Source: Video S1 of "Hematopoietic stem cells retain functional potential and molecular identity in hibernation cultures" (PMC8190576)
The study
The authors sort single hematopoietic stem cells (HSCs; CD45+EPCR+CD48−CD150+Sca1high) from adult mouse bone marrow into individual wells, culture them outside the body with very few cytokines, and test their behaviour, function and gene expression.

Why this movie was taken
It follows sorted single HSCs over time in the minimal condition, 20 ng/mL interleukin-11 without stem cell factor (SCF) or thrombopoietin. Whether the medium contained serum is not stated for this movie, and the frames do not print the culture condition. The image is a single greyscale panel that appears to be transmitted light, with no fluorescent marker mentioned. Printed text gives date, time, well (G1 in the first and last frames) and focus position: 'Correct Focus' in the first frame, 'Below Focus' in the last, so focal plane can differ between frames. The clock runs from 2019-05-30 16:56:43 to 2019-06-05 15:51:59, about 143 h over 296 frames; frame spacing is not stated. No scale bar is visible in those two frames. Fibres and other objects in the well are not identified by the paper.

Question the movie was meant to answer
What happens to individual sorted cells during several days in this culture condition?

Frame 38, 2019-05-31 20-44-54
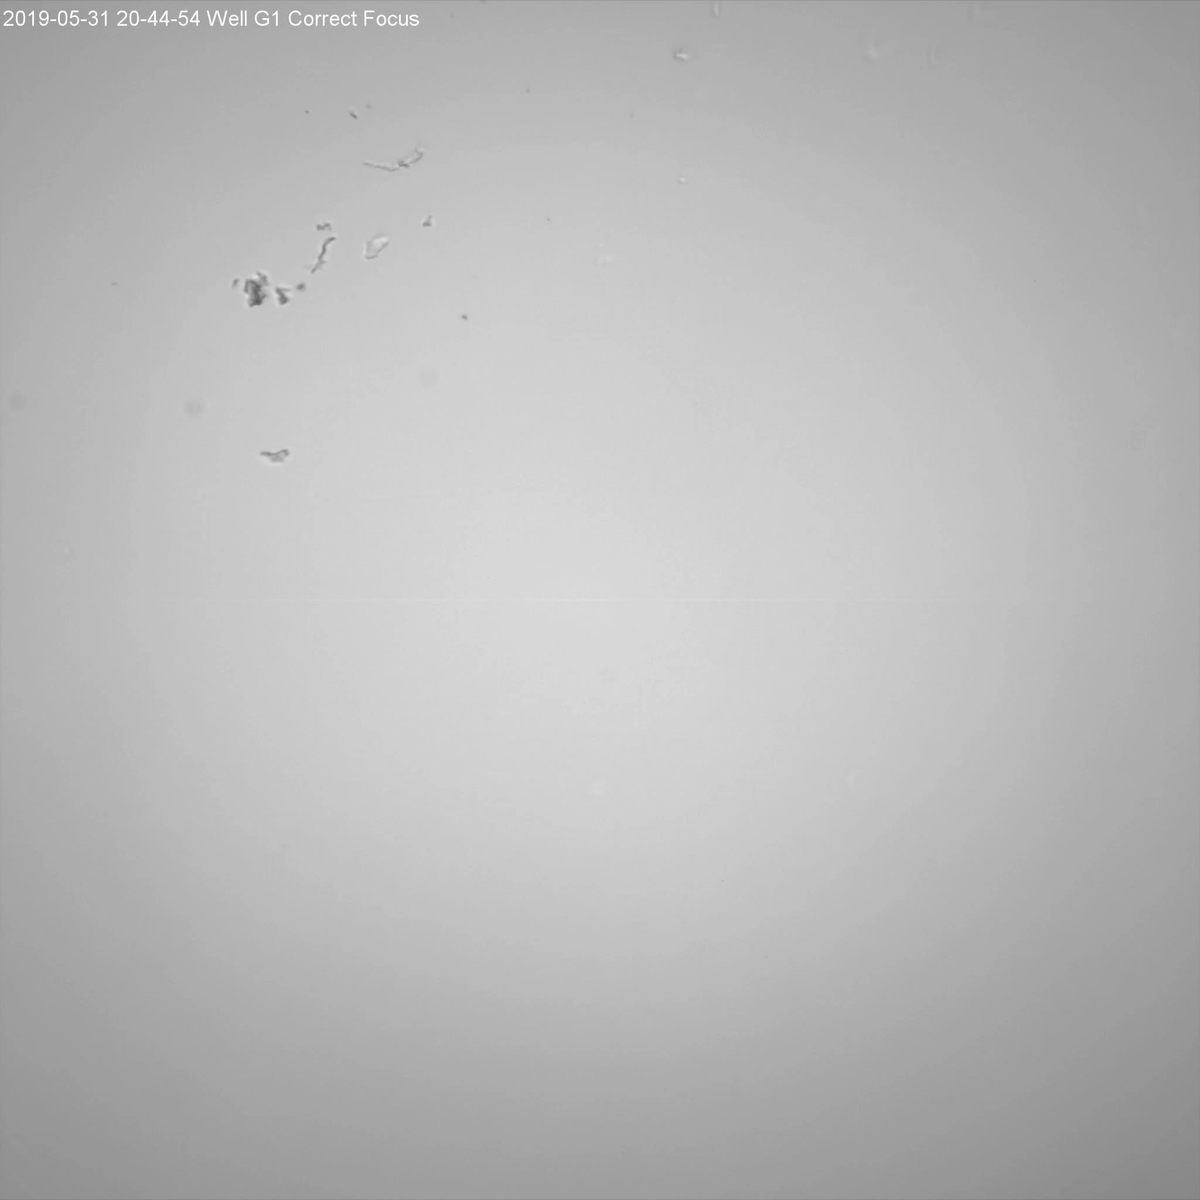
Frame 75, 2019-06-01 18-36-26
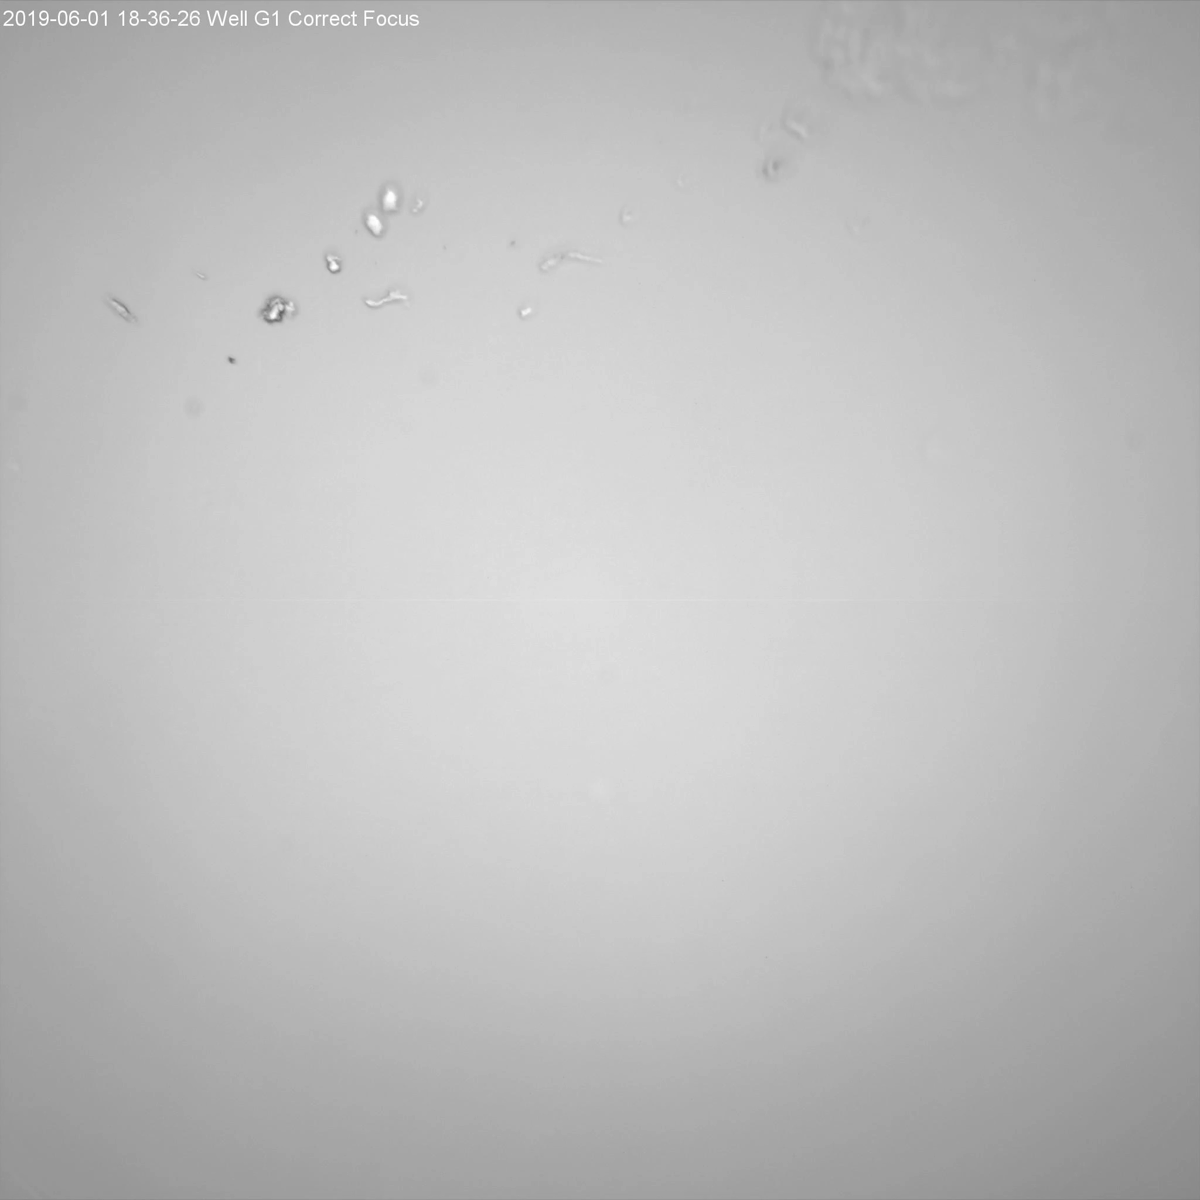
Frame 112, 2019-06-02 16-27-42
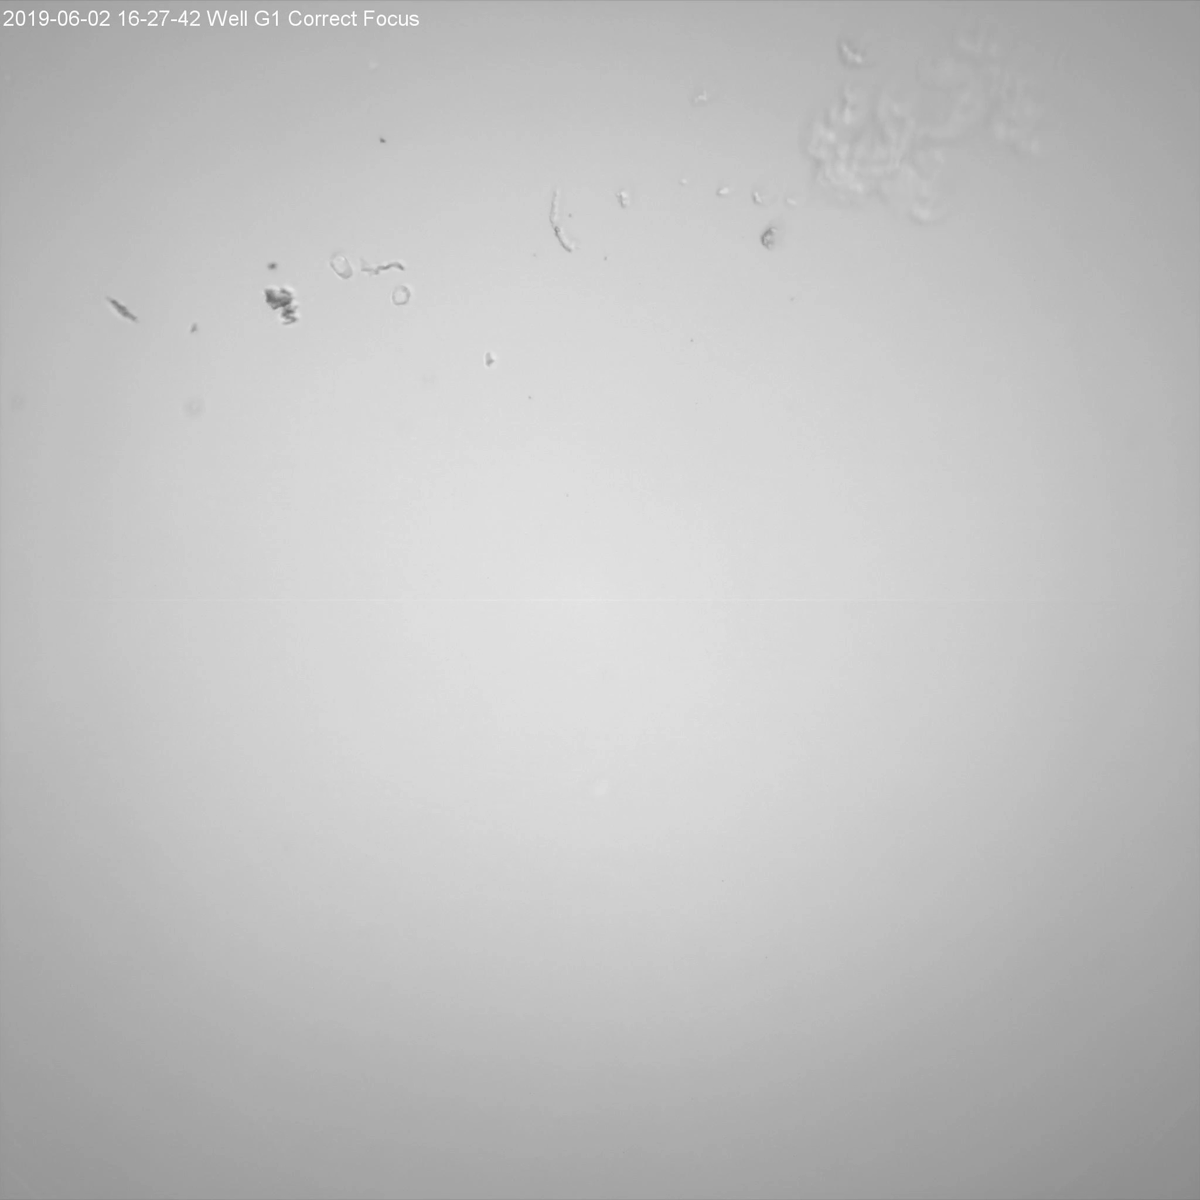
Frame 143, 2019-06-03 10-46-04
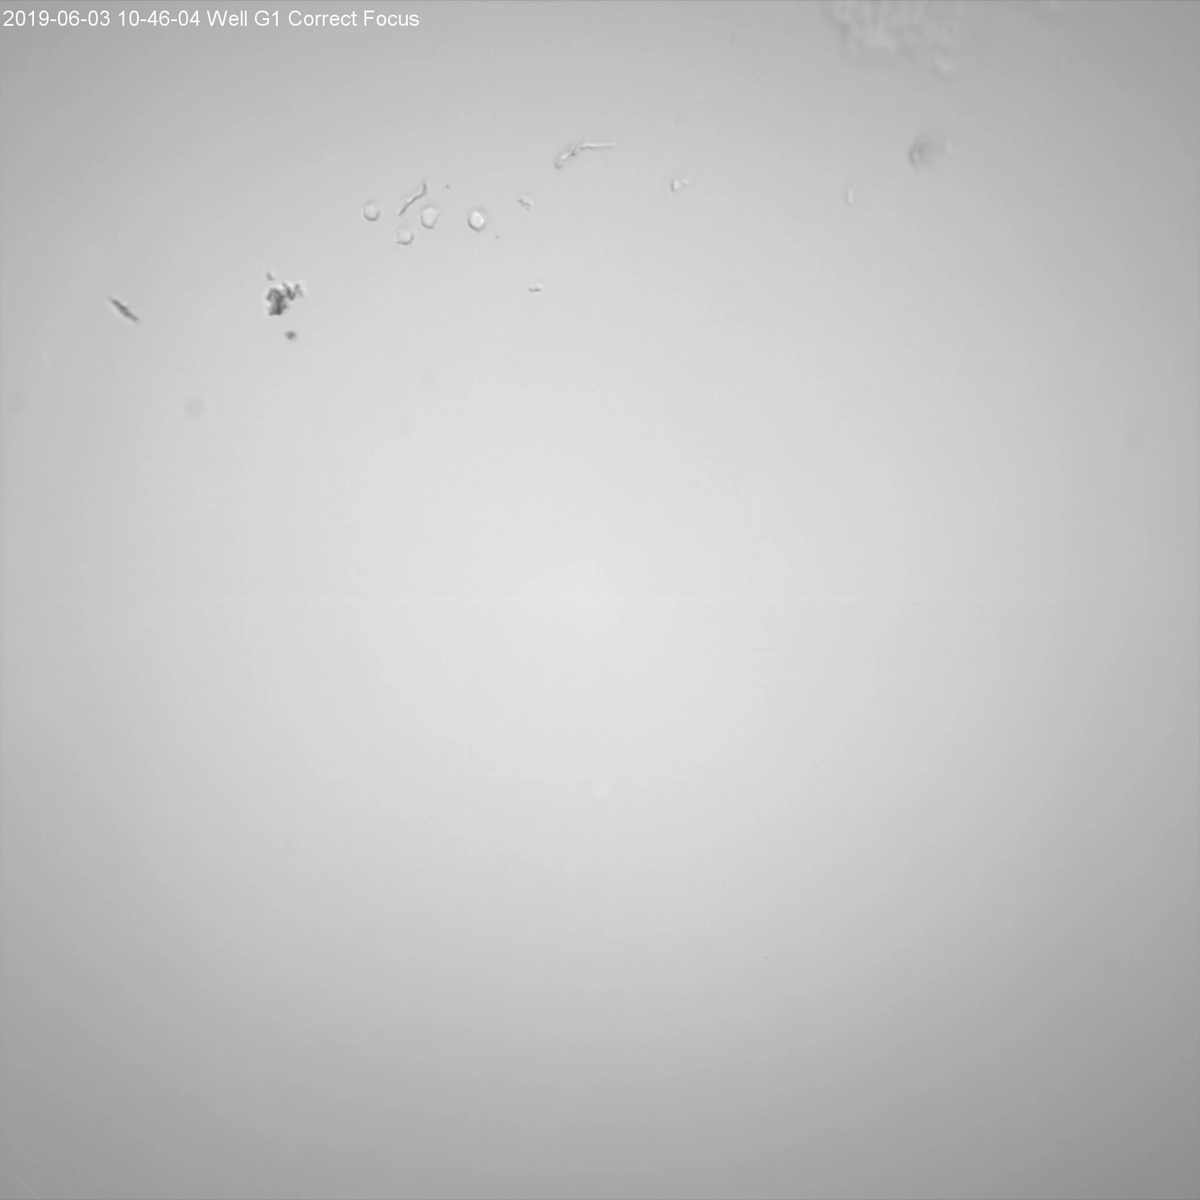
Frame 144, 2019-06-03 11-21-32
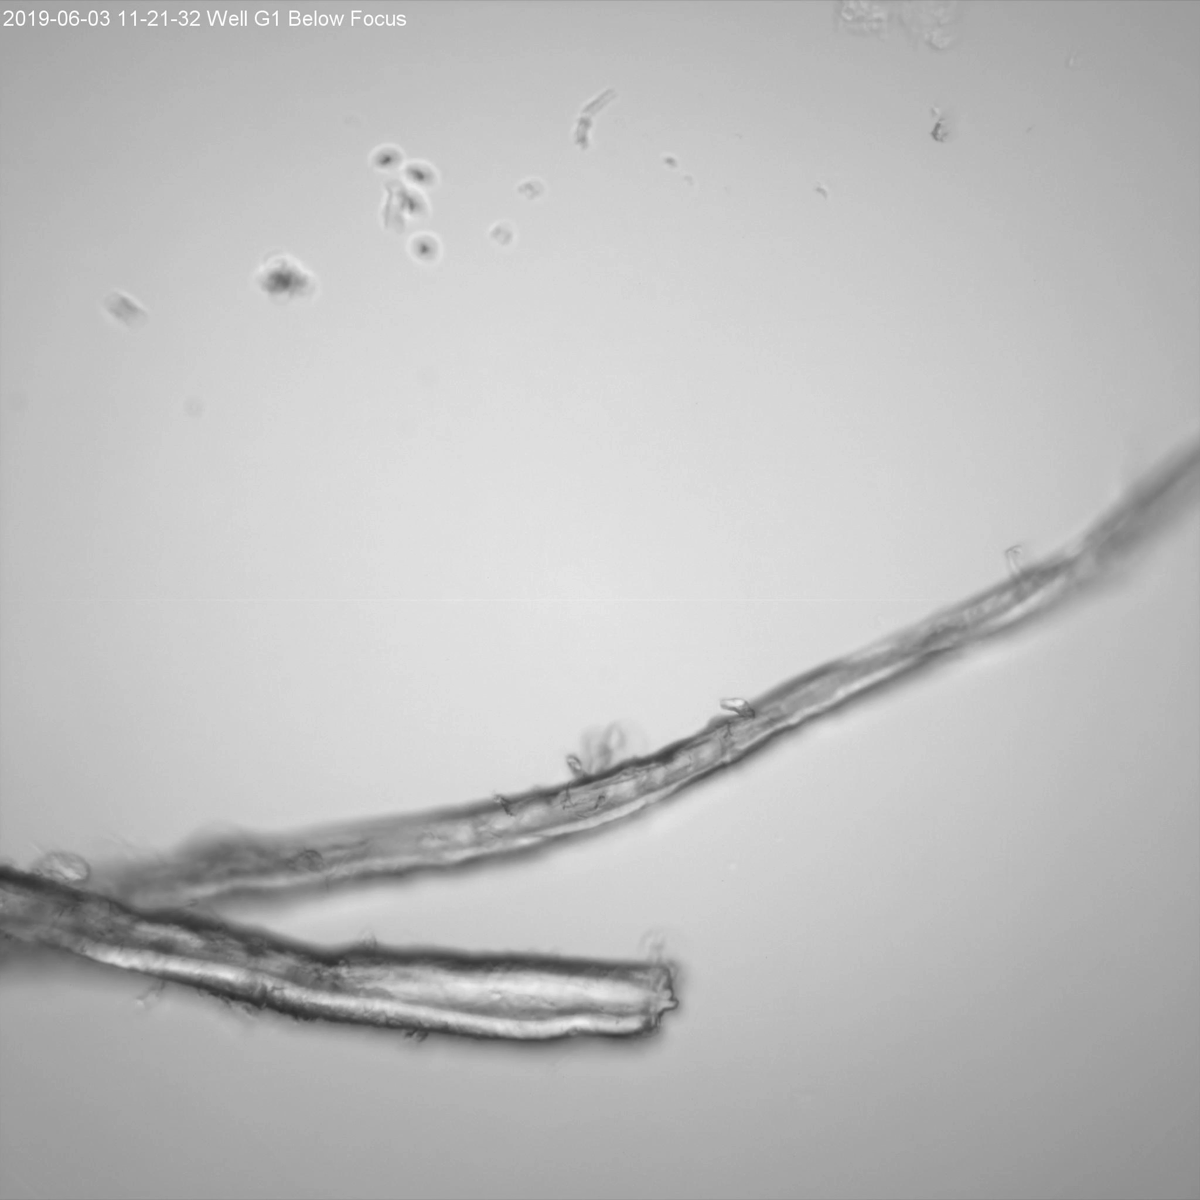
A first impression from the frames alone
A sorted HSC in stated IL-11-only medium completes 1-2-4-8 with no visible death. Seen: one cell stays single until about 42 h, becomes two (frames 62-63), four (frames 124-125 and 138-139), five (219-220), then six, seven and eight by frame 267. All eight persist to the end. Published work cited in the notes: without SCF and thrombopoietin about 99% of HSCs stay undivided for a week and only 20-40% survive. Inference: this founder escaped the hold on cell-cycle entry, through priming before sorting, through serum, or because this well does not have the stated medium. Complete survival of all descendants suggests that survival and cycling were relieved together, as one upstream difference (for example an active PI3K or STAT signal) would do. Limits: one well, and no medium printed on the frames.

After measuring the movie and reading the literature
Dividing stem cell was probably given growth factor
In the one well filmed, a single blood stem cell really does divide into eight cells, but the imaging schedule matches the second week of the experiment, after the growth factor SCF was added, so it is most likely a stem cell waking up as the paper describes and not one that escaped the non-dividing condition.

First, what cannot be tested: no frame prints the medium or when SCF was added, and there is no second movie. The cause of division in this well is therefore inferred.

What is seen. In one well of one movie, one motile cell stays single until 42.0 h on the movie clock and is two cells at 42.6 h. It becomes three at 79.2 h, four at 87.5 h, five at 117.6 h, and six, seven and eight by 133.3 h. Eight of eight remain at the end, and no death is seen in the frames sampled. The fibre and focus change at frame 144 do not alter the count. The reader's observation holds.

What it means. The reader took the medium to be IL-11 alone and inferred escape from the hold on division. The imaging clock argues otherwise. Frames come every 50 min, then, after a 72-min gap on 31 May, every 35.4 min, then every 20 min from 3 June. The supplemental methods give that series: 50 min over 96 wells for 7 days; plate removed and 300 ng/mL SCF added to 67 wells, 35 min; 17 wells by day 11, 20 min. The interval ratio predicts 68 wells. The file thus appears to cover roughly days 7 to 13.

When SCF went in is less certain. The first frame is empty and the clump moves 116, 104 and 51 px over frames 2-5, as after handling, but only 7 px across the 72-min gap. This favours addition before frame 1, and divisions at 42.6 and 79.2 h then fit the paper's curve for hibernated HSCs given SCF (Fig. 1D). Against that, Methods tie SCF to the change to 35 min; the first division would then come 23-24 h after SCF, when only about 4% of clones had divided. Either way every division follows SCF. A fresh plate with SCF would show the same timing and cannot be excluded, though the cadence fits it poorly.

With SCF present, survival of all descendants needs no special signal: the paper already shows SCF supporting survival and division (Fig. 1B,C).

What remains. The text cites Video S1 for non-division and its legend says only 'hibernation cultures', yet the file does not show the seven-day window, so it neither supports nor contradicts that claim. A true divider in IL-11 alone stays possible, at about 4%: 5 of 639 survivors were such cells. The plate log for 30-31 May 2019 would settle it.

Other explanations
1. True IL-11-only escape in G1 (about 4%). For: text and legend call Video S1 a hibernation culture; 5 of 639 survivors did divide. Against: the three-step cadence matches the SCF schedule; only about 18 h at 50 min; division timing like SCF-treated cells.
2. SCF added in the 72-min gap of 31 May (about 25%, contained within the preferred 88%). For: 35-min imaging follows directly, as Methods say. Against: clump moves only 7 px across the gap; first division would be early; 3 June would be day 10. All divisions still follow SCF.
3. Fresh plate with SCF from day 0 (about 7%). For: Fig. 1D curves of fresh and hibernated HSCs overlap, and Fig. 3D shows similar timing in fresh cells with SCF, so timing cannot separate them; frames 1-5 also suit a newly placed plate. Against: no such time-lapse is described; cadence fits days 7-14.
4. Counting artefact or second founder (about 1%). For: before frame 4 the cell is not securely followed, and a refractile particle is near it in frames 6-7. Against: that particle becomes butterfly-shaped debris by frame 8; daughters appear as adjacent pairs.

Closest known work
Nearest: PMC8190576 (source, opened). Same cells, same schedule; division of hibernated HSCs after SCF is in Fig. 1D, rare division in IL-11 alone (5/639) in the text. Left as new: only the timing of the third round in one unannotated well, which is not a finding.
PMC8571517 (protocol companion, passages opened): about 99% undivided, about 0.8% divide; its Fig. 3 caption describes one well at days 1, 3 and 7 without division (picture not seen).
PMC4349889 (search listing only): single E-SLAM HSC first and second division scored in plates; medium not checked.
PMC5781326 (search listing only): live tracking of mouse HSC divisions; different reporter and cytokines.

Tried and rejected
Automatic blob counting, frames 144-296: medians 7-8 for four cells and 11 for eight, because clump, rings and rod are counted; it failed its own check, so counts are by eye. First timestamp script printed nothing, replaced by a check, which has zero/nine misreads. Fibre and focus switch at frame 144 as a source of extra cells: rejected, four before and after. Plate disturbance at the frame 23-24 gap: not seen, 7 px against a median 22; the clump touched a particle in frame 24, so its centroid is approximate. Searches for independent IL-11-only division reports: none surfaced beyond the authors' two papers.

